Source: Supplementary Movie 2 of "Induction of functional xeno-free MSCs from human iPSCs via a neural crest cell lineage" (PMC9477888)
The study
The authors derive mesenchymal stromal cells (XF-iMSCs) from human iPS cells under xeno-free conditions, transplant them into mouse bone and muscle injury models, and use cultured mouse myoblasts to test whether factors the cells secrete act on muscle differentiation.

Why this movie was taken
It is one of four movies of primary myoblasts from newborn C57BL/6 mice kept for 3 days in different media: proliferation medium, differentiation medium (DM), DM conditioned by XF-iMSCs, or DM plus the protein peroxidasin. This one is plain DM (high-glucose DMEM with 5% horse serum), the comparison for the conditioned and supplemented media. Cells were seeded on Matrigel-coated 24-well plates; the paper mentions fresh medium being given before movement was assessed. Single greyscale phase-contrast view, no fluorescent marker. Movement in such recordings was measured with an ImageJ plugin (TPIV). The file has 200 frames; frame interval, total duration and scale are not stated.

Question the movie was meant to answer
What do the cells look like after 3 days in plain DM, and is there any movement, where, how much and with what timing?

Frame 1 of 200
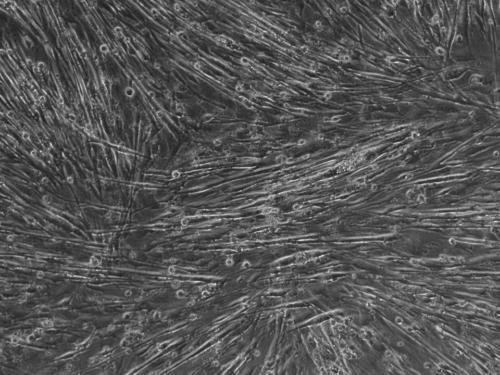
Primary mouse myoblasts are muscle progenitors that, when growth factors are withdrawn, leave the cell cycle, align, and fuse into multinucleated myotubes. Horse serum at 5% provides that switch here. Known from other work, maturing myotubes assemble sarcomeres and couple membrane excitation to calcium release from the sarcoplasmic reticulum; primary cultures can then twitch spontaneously. The movie asks how far plain DM takes the cells along this path, with movement as the functional readout and this culture as the baseline for iMSC-secreted factors and peroxidasin.

After three days the culture is well into differentiation: long, thin, phase-bright cells cover most of the well and lie parallel in bundles, as expected of myotubes and elongated myocytes. Bundles of different orientation meet at angles, and in the close-up some fibres cross over others, so contraction in one could tug on neighbours of another alignment. Flatter, darker areas between bundles probably hold unfused myoblasts or fibroblasts. Scattered round, refractile cells sit on the layer, probably dying or loosely attached cells, with granular clusters that may be debris.

Nuclei and striations are not resolved, so fusion and sarcomere assembly are inferred from shape. A single frame cannot show whether any cell contracts.

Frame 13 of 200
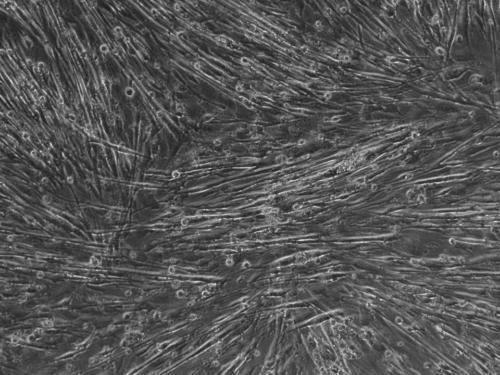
The myotubes stay mechanically quiet over this interval: no fibre visibly shortens, bends or pulls on its neighbours. In the close-up, the blunt-ended fibre beside the flat, dark area and the hooked fibre facing it keep their positions and outlines, as do the crossing bundles. The round cells also hold their places, so they are probably attached to the layer rather than floating free, and they show no sign of being tugged from below.

The elongated, aligned form is therefore not accompanied by visible contraction here. The cells may lack organised sarcomeres or mature excitation–calcium coupling, or they may be able to contract but be resting between infrequent spontaneous twitches; this stretch cannot separate these. Very small or very brief twitches could also escape notice. The lack of crawling or fusion says little, since both are slow processes and the frame interval is unknown.

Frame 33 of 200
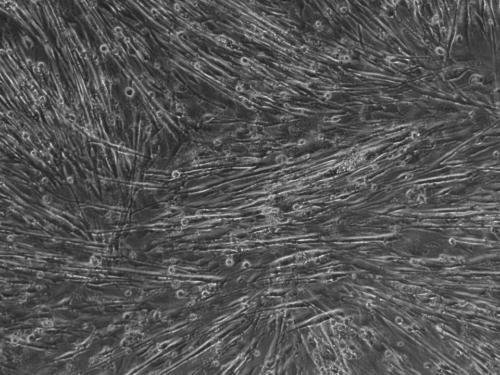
One myotube, or a small group, now twitches. In the oblique bundle above the transverse one, a granular stretch of fibre jumps a small distance along its own long axis at frame 20, slides back over about five frames, and does the same at frames 26 and 32. The step is tiny, roughly a twentieth of a round cell's width, but its fast start, slower return and movement along the fibre are what a spontaneous contraction should look like. The even spacing, one twitch every six frames, suggests a cell firing by itself in a short burst.

So at least this cell already has working contractile machinery and some trigger for it, probably spontaneous membrane firing followed by calcium release, although neither is reported here. The rest of the layer stays still: the steeply angled bundles, the fibres bridging into the transverse set and the round cells on them keep their places, so the activity is local and does not recruit neighbours.

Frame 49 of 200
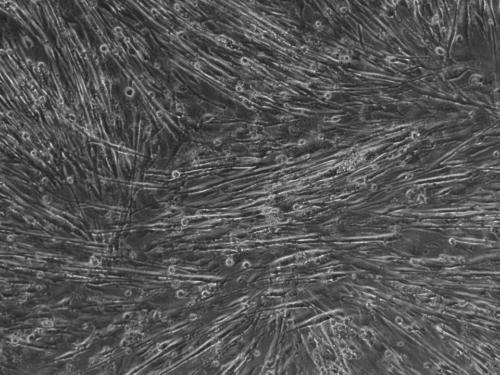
A second group of myotubes contracts while the first falls silent. The oblique-bundle fibre finishes its third twitch by about frame 38 and does not fire again in this stretch. At frame 40 fibres in the bundle radiating to the edge of the field, beside the fan, shorten abruptly: a fibre with a bright, blunt end is drawn along its axis toward the field edge, and neighbouring strips slide past or toward each other by up to about a seventh of a round cell's width. The movement peaks at frame 41 and has relaxed by about frame 45.

The affected fibres all start within the same frame, so they are probably one branched syncytium, electrically coupled cells, or passive neighbours dragged by one contracting fibre. Even aligned cells about a quarter of the field away along the bundle are nudged toward the site, which shows how attachments pass force along the layer. Elsewhere, including the blunt-ended and hooked fibres around the flat area, nothing moves, so the two sites fire independently so far.

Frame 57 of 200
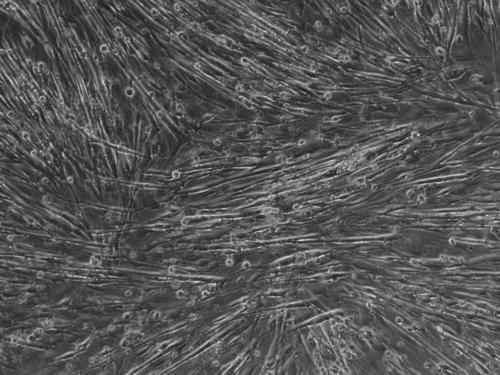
The myotubes of the radiating bundle contract again, starting at frame 56 and fully shortened by frame 57. The bright, blunt fibre end is pulled the same way and nearly as far as in the twitch 16 frames earlier, and the strips beside it move in the same opposing directions. A response of the same form and similar size each time fits all-or-none excitation of the same cells, since a gradual or chemical change would more likely vary or drift; membrane potential is not recorded, so this remains an inference.

The rest of the culture is quiet. The oblique-bundle fibre that twitched earlier stays silent, and the blunt-ended and hooked fibres around the flat area, with the round cells on the layer, keep their places. Contraction in plain DM is therefore present but confined to a few cells, and firm anchorage of the others may damp how far it spreads.

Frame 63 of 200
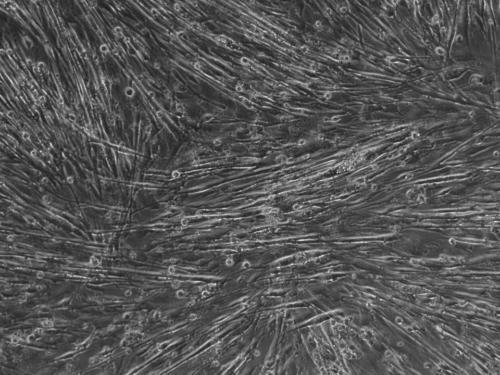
The radiating bundle relaxes. Its fibres are still largely shortened at frame 58 and slide back to their resting positions by about frame 62, so shortening took one to two frames and relaxation about four. This asymmetry is characteristic of muscle: activation is quick, whereas relaxation waits for calcium to be pumped back into its store and for the stretched attachments to recoil, although calcium is not seen here. The bright fibre end returns to its starting place, so it has neither slipped nor torn from its anchor.

No other group fires in this stretch. The blunt-ended and hooked fibres around the flat area and the fan below them keep their length and course, so the twitch did not spread to differently aligned bundles.

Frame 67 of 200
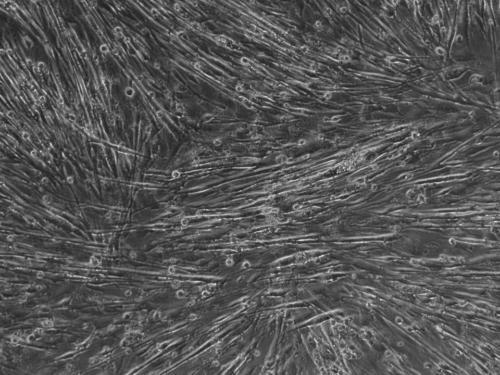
The whole layer is at rest across these four frames, including the two places that contracted earlier. The fibres of the radiating bundle sit at their resting positions, the oblique-bundle fibre stays silent, and the blunt-ended and hooked fibres keep their gap.

Rest between twitches is expected of spontaneously firing myotubes and does not mean they have lost the ability to contract. The two intervals known so far differ widely between sites, about six frames in the oblique bundle and 16 in the radiating one, so no common rhythm drives the culture.

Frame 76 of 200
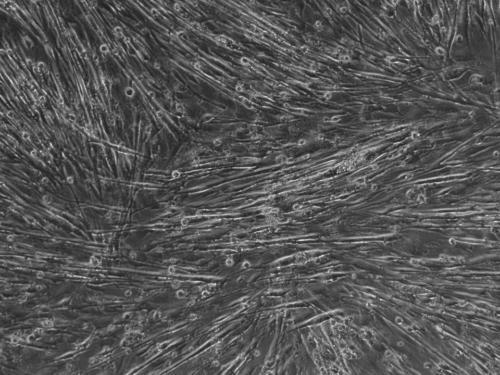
A third, separate cell twitches. Starting at frame 72, a short, broad, blunt-ended cell lying among the parallel fibres to the side of the fan opposite the radiating bundle shifts slightly along its length, by a few hundredths of a round cell's width, then returns over about five frames. The time course matches the earlier twitches, so a small myotube contracting is the likeliest reading, although a movement this small could also be a passive tug from a neighbour that is not itself seen to shorten.

The two earlier sites are silent, and the blunt-ended and hooked fibres, the thick oblique fibre and the cell clusters near them do not move. Contractile ability has thus appeared in scattered single cells or small groups, as expected if neighbouring myoblasts fuse and mature at different times.

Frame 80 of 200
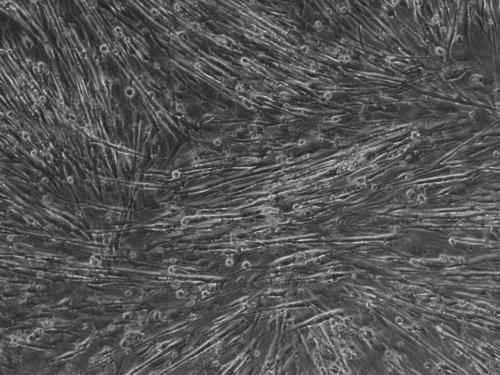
The radiating bundle begins to contract again at frame 80, 24 frames after its previous onset. The bright, blunt fibre end has moved only part of the way and its neighbours are starting to slide in the same opposing directions as before, so this frame catches the shortening in progress.

The gap since the last twitch is longer than the 16 frames before it, so these myotubes fire irregularly and show no steady beat. The rest of the culture stays still: the blunt-ended and hooked fibres keep their gap, the lumpy elongated cell below it keeps its length, and the oblique-bundle fibre remains silent.

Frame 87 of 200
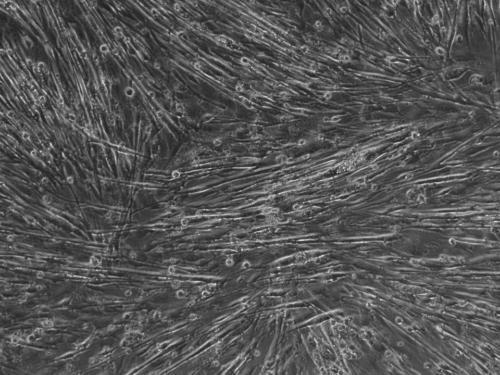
The radiating bundle reaches full shortening at frame 81 and relaxes by about frame 85, repeating the quick pull and slower return of its first two twitches. Direction and size are again nearly the same, and the fibre ends come back to their resting places, so the attachments hold the load elastically each time. The weak tug on aligned cells farther along the bundle recurs with it.

The contraction stays within this bundle and the cells attached to it. The blunt-ended and hooked fibres, the thin flat cell between them and the round cells on the fan do not move, so mechanical or electrical coupling to the differently aligned cells is too weak to recruit them.

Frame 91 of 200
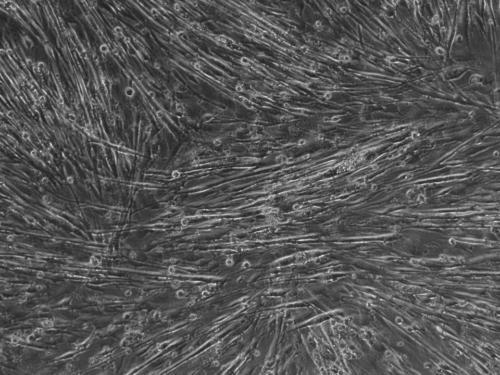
The radiating bundle contracts for a fourth time, beginning at frame 88, only eight frames after the previous onset. The fibres are at full shortening by frame 89 and are still largely shortened at frame 91, so the contraction is held somewhat longer than the first. A brief run of closely spaced action potentials could sustain it, as in other muscle, but that is a guess.

Onset intervals of 16, 24 and now 8 frames confirm irregular firing, and the short last gap shows that the cells recover quickly enough to contract fully again. The steeply angled bundle, the fibres bridging from it, and the blunt-ended and hooked fibres keep their places, so the activity remains local.

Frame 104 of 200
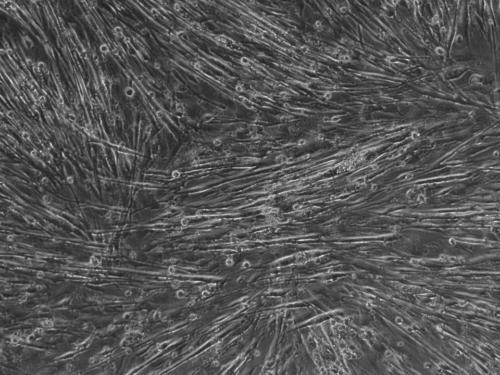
Activity passes from one site to another. The radiating bundle relaxes by about frame 94 and then stays quiet. At frame 99 the granular fibre stretch in the oblique bundle, silent since about frame 38, twitches once along the same axis and by about the same small amount as before, and returns by about frame 103.

This cell therefore kept its ability to contract through a silence of more than 60 frames, so what changed was probably its excitation: a membrane drifting in and out of threshold would give such bouts, although nothing here reports voltage. Neither site fires in response to the other. The blunt-ended and hooked fibres, the thick oblique fibre and the round cells stay at rest, as most of the layer has throughout.

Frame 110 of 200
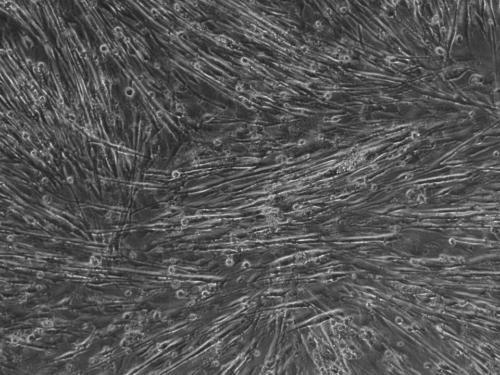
A fibre in the centre of the dense transverse bundle now contracts. From frame 106 the fibre segments on either side of the granular cluster move toward each other, reach full shortening at about frames 107–109, and are already lengthening at frame 110. Each side moves by less than a tenth of a round cell's width. Two ends converging on a common middle is direct evidence of shortening: a cell merely dragged by a neighbour would shift in one direction.

This adds another active myotube, in the most crowded and best aligned part of the layer. Adjacent fibres, the arched cells below and the two round cells under the bundle barely move, so close packing does not by itself spread the contraction.

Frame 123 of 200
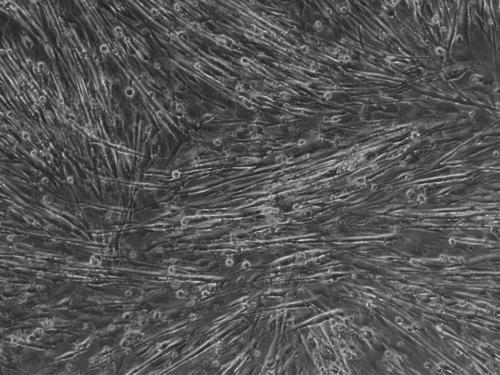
The central fibre finishes relaxing by about frame 113, and the oblique-bundle myotube starts a new bout, twitching at frames 115 and 122. Each twitch again jumps along the fibre and subsides over about five frames. The seven-frame spacing is close to the six frames of its first bout, so this cell seems to have a preferred firing rate when active, interrupted by long silences.

The radiating bundle stays silent at the same time, which shows that the sites keep their own timing. In the centre, the long straight fibre below the transverse bundle, the short arched fibres beneath it and the two round cells keep their places.

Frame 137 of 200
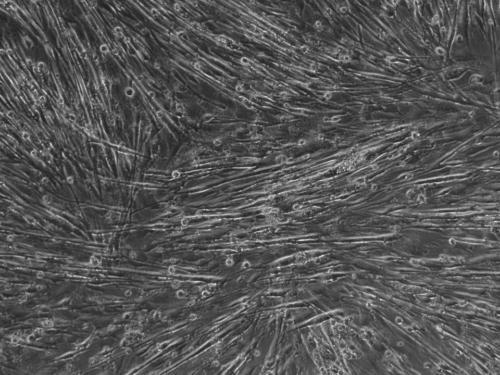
The oblique-bundle myotube keeps beating, with new twitches at frames 129 and 135. With onsets at 115, 122, 129 and 135, the intervals are six to seven frames, a regular rhythm unlike the irregular firing of the radiating bundle. Its displacement stays about the same from beat to beat, so there is no sign of fatigue or of attachments giving way.

Such rhythm in a culture containing no motor neurons points to pacemaking within the muscle cells, as spontaneous action potentials are known in cultured rat myotubes (PMC5095645). The layer around it stays still: at the junction of steep and transverse bundles the fibre tips keep their distance from the flat area, and the radiating bundle and central fibre remain silent.

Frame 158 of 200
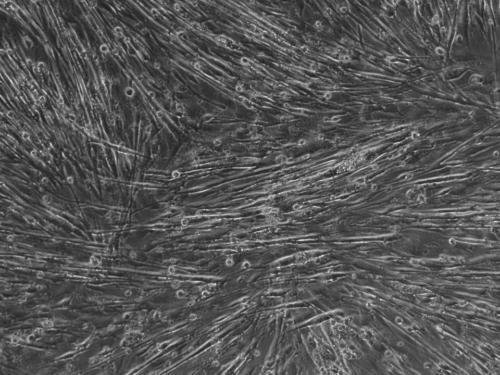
Two groups of myotubes contract in this stretch, each on its own schedule. The oblique-bundle fibre continues its train at frames 143, 148 and 154, now at intervals of five to eight frames. The radiating bundle, silent since about frame 94, contracts for the fifth time: it starts at frame 148, is fully shortened at 149–150 and relaxes by about 153, with the same directions and size as its earlier twitches.

Both sites start a contraction at frame 148, but the oblique-bundle fibre was already beating and its other twitches have no partner, so coincidence is the simpler reading. The 60-frame gap shows how unevenly the radiating bundle fires. The meeting point of steep and transverse bundles, with its bridging fibres and round cells, stays still.

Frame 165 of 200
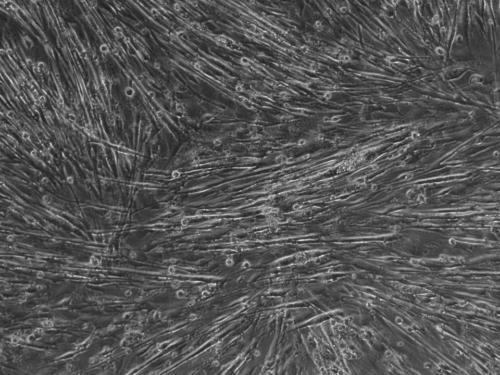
The oblique-bundle myotube makes another twitch at frame 160, completing a train of eight since frame 115, and is back near rest by frame 165. As it subsides, the central fibre under the granular cluster contracts for the second time, beginning at frame 163. The segments on either side of the cluster again move toward each other, and they are fully shortened at frames 164–165.

The same converging pattern as in its earlier contraction, more than 50 frames before, shows that this is a repeatable act of one fibre and was not debris shifting on the layer. The long straight fibre below the transverse bundle, the arched cells beneath it and the two round cells keep their places, so the shortening is taken up within the bundle.

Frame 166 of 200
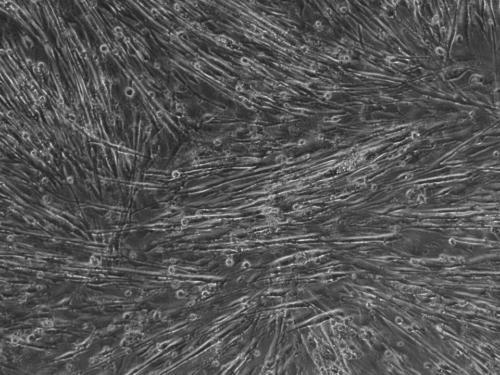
The central fibre stays shortened across this single step, with the segments on either side of the granular cluster still drawn together. The holding of the shortened state beyond its peak suggests that its calcium has not yet been cleared, or that it is being fired again, but neither can be seen.

The other contractile sites are at rest. The blunt-ended and hooked fibres and the round cells on the fan do not move either, so the contraction remains confined to one fibre and its immediate attachments.

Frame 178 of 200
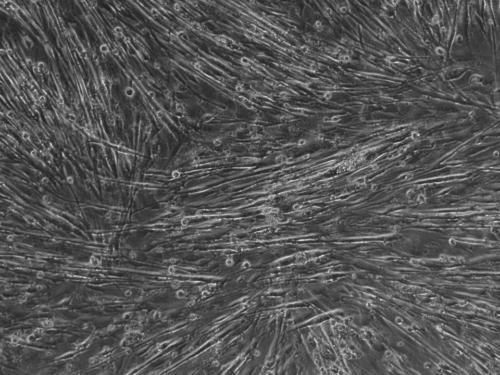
The central fibre relaxes. Its segments slide apart and are essentially back at their resting positions by about frame 170, a slower return than after its first contraction. After that the whole layer is quiet to the end of this stretch: the oblique-bundle myotube has stopped beating, the radiating bundle has not fired since about frame 153, and the paired fibres ending at the flat area and the arched fibres beneath them keep their shape.

The simultaneous silence of all sites needs no common cause, because each has already shown long gaps between its contractions.

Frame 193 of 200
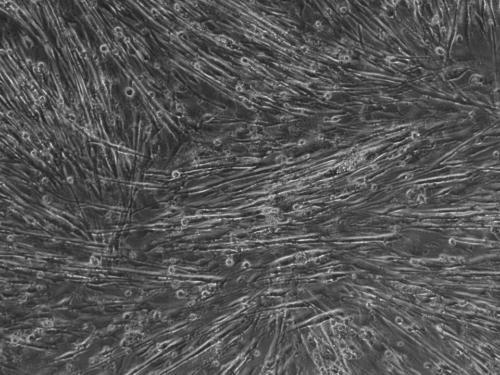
The layer stays at rest throughout this stretch, including every site that contracted before. The central fibre, the oblique-bundle myotube and the radiating bundle keep their positions, and so do the long straight fibre below the transverse bundle, the arched fibres beneath it and the two round cells.

The quiet is no longer than gaps already seen at each of these sites, so it does not show exhaustion or damage. It fits sparse spontaneous firing by a few competent myotubes in a layer whose other cells have not been seen to contract. For those others, immature sarcomeres or calcium coupling, lack of excitation, and nearly isometric force all remain possible.

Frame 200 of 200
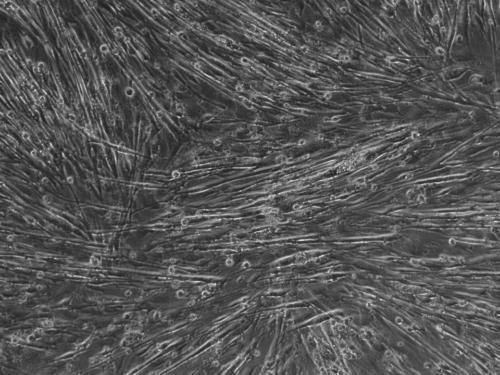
The myotubes end the recording at rest, with no site contracting in these last frames. The fibres that twitched earlier are back where they began, so their contractions were fully reversible and left the anchorage intact.

After three days in plain DM, then, the culture is dense, elongated and aligned, and a few of its cells already contract spontaneously. The radiating bundle fired five times at irregular intervals, the oblique-bundle myotube in bouts of one twitch every five to eight frames, the central fibre twice, and one small cell probably once. The movements are small and occupy only about 2% of the field. Contractile machinery and excitation have therefore matured together in some myotubes, while most of the layer stays still. Whether those quiet cells are immature, unexcited or too firmly held cannot be told from this movie.

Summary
Primary mouse myoblasts in low-serum medium normally leave the cell cycle, elongate, align and fuse. Known from other work, the resulting myotubes then build sarcomeres and couple membrane excitation to calcium release. Cultured rat myotubes contract spontaneously from about three days after replating (PMC5095645).

At frame 1 this culture already shows long, thin, phase-bright cells in dense parallel bundles of several orientations. Flatter areas between them probably hold unfused myoblasts or fibroblasts. I called the long cells myotubes throughout, but nuclei and striations are not resolved, so some may be unfused myocytes.

Most of the layer stays still from frame 1 to frame 200, but a few cells contract. A granular fibre in the oblique bundle twitches at frames 20, 26 and 32, at 99, and then in a train from 115 to 160. Fibres of the radiating bundle at the edge of the field contract at frames 40, 56, 80, 88 and 148. A fibre in the central transverse bundle shortens from both sides at about frames 106 and 163, and a small broad cell probably twitches once at frame 72. Each movement begins within one to three frames and typically relaxes over about four to six, and the fibres return to where they began. Some myotubes are therefore already able to contract and are being excited, while the others may be immature, unexcited or too firmly held to move. The frame interval is unstated, so none of this can be given in seconds.

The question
After 3 days in plain DM the cells are elongated, dense and aligned, and movement is present but sparse. It occurs at three repeating sites and one probable single event, together about 2% of the field. Displacements are small, from a few hundredths to about a seventh of a round cell's width. Timing differs by site: irregular in the radiating bundle (onsets 8 to 60 frames apart), rhythmic in bouts in the oblique bundle (five to eight frames), and only two contractions 57 frames apart in the centre.

The movie answers the movement question well in frames, though not in seconds or micrometres, and answers appearance at the level of shape but not fusion or sarcomere assembly. Measured the same way, the companion proliferation-medium movie shows no twitches, while twitch-like movement reaches about 62% of the field with XF-iMSC-conditioned DM and 29% with DM plus peroxidasin. Plain DM thus looks like the low end of a graded response, but these are single fields, so the ranking needs replicates. Movements smaller than those detected here could still be missed.

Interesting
1. The active sites keep separate timing: one is rhythmic in bouts, one irregular, one rare. This suggests independent pacemaking in single myotubes or small coupled groups; the timing is clear, the cause a guess. Test: calcium imaging with tetrodotoxin or gap-junction block.

2. In the radiating bundle several fibres start within one frame, neighbouring strips slide in opposite directions, and aligned cells about a quarter of the field away are tugged. This could be one branched syncytium, electrical coupling or passive drag. Concurrent firing across cultured myotubes has been attributed to coupling, possibly through unfinished fusion (PMC5095645). Test: dye transfer between the fibres, voltage imaging, or cutting one fibre.

3. Aligned domains meet at flat, sparsely filled junctions, notably left of centre where steep and transverse bundles converge, and the fan below the centre curves round a comet-like defect. In primary myoblasts fusion is most frequent at the heads of comet-shaped defects and least frequent at the three-armed kind (PMC13594122), so such sites may either favour or limit fusion. The pattern is clear; any effect here is a guess. Test: map orientation, then stain myosin heavy chain and nuclei.

4. Some long fibres cross a bundle of another alignment. In C2C12 myoblasts, perpendicular layers form at stationary defects as cells migrate over one another (PMC10019763), which could apply here. The crossing is clear, its origin uncertain. Test: confocal imaging of membrane-labelled cells and time-lapse from seeding.

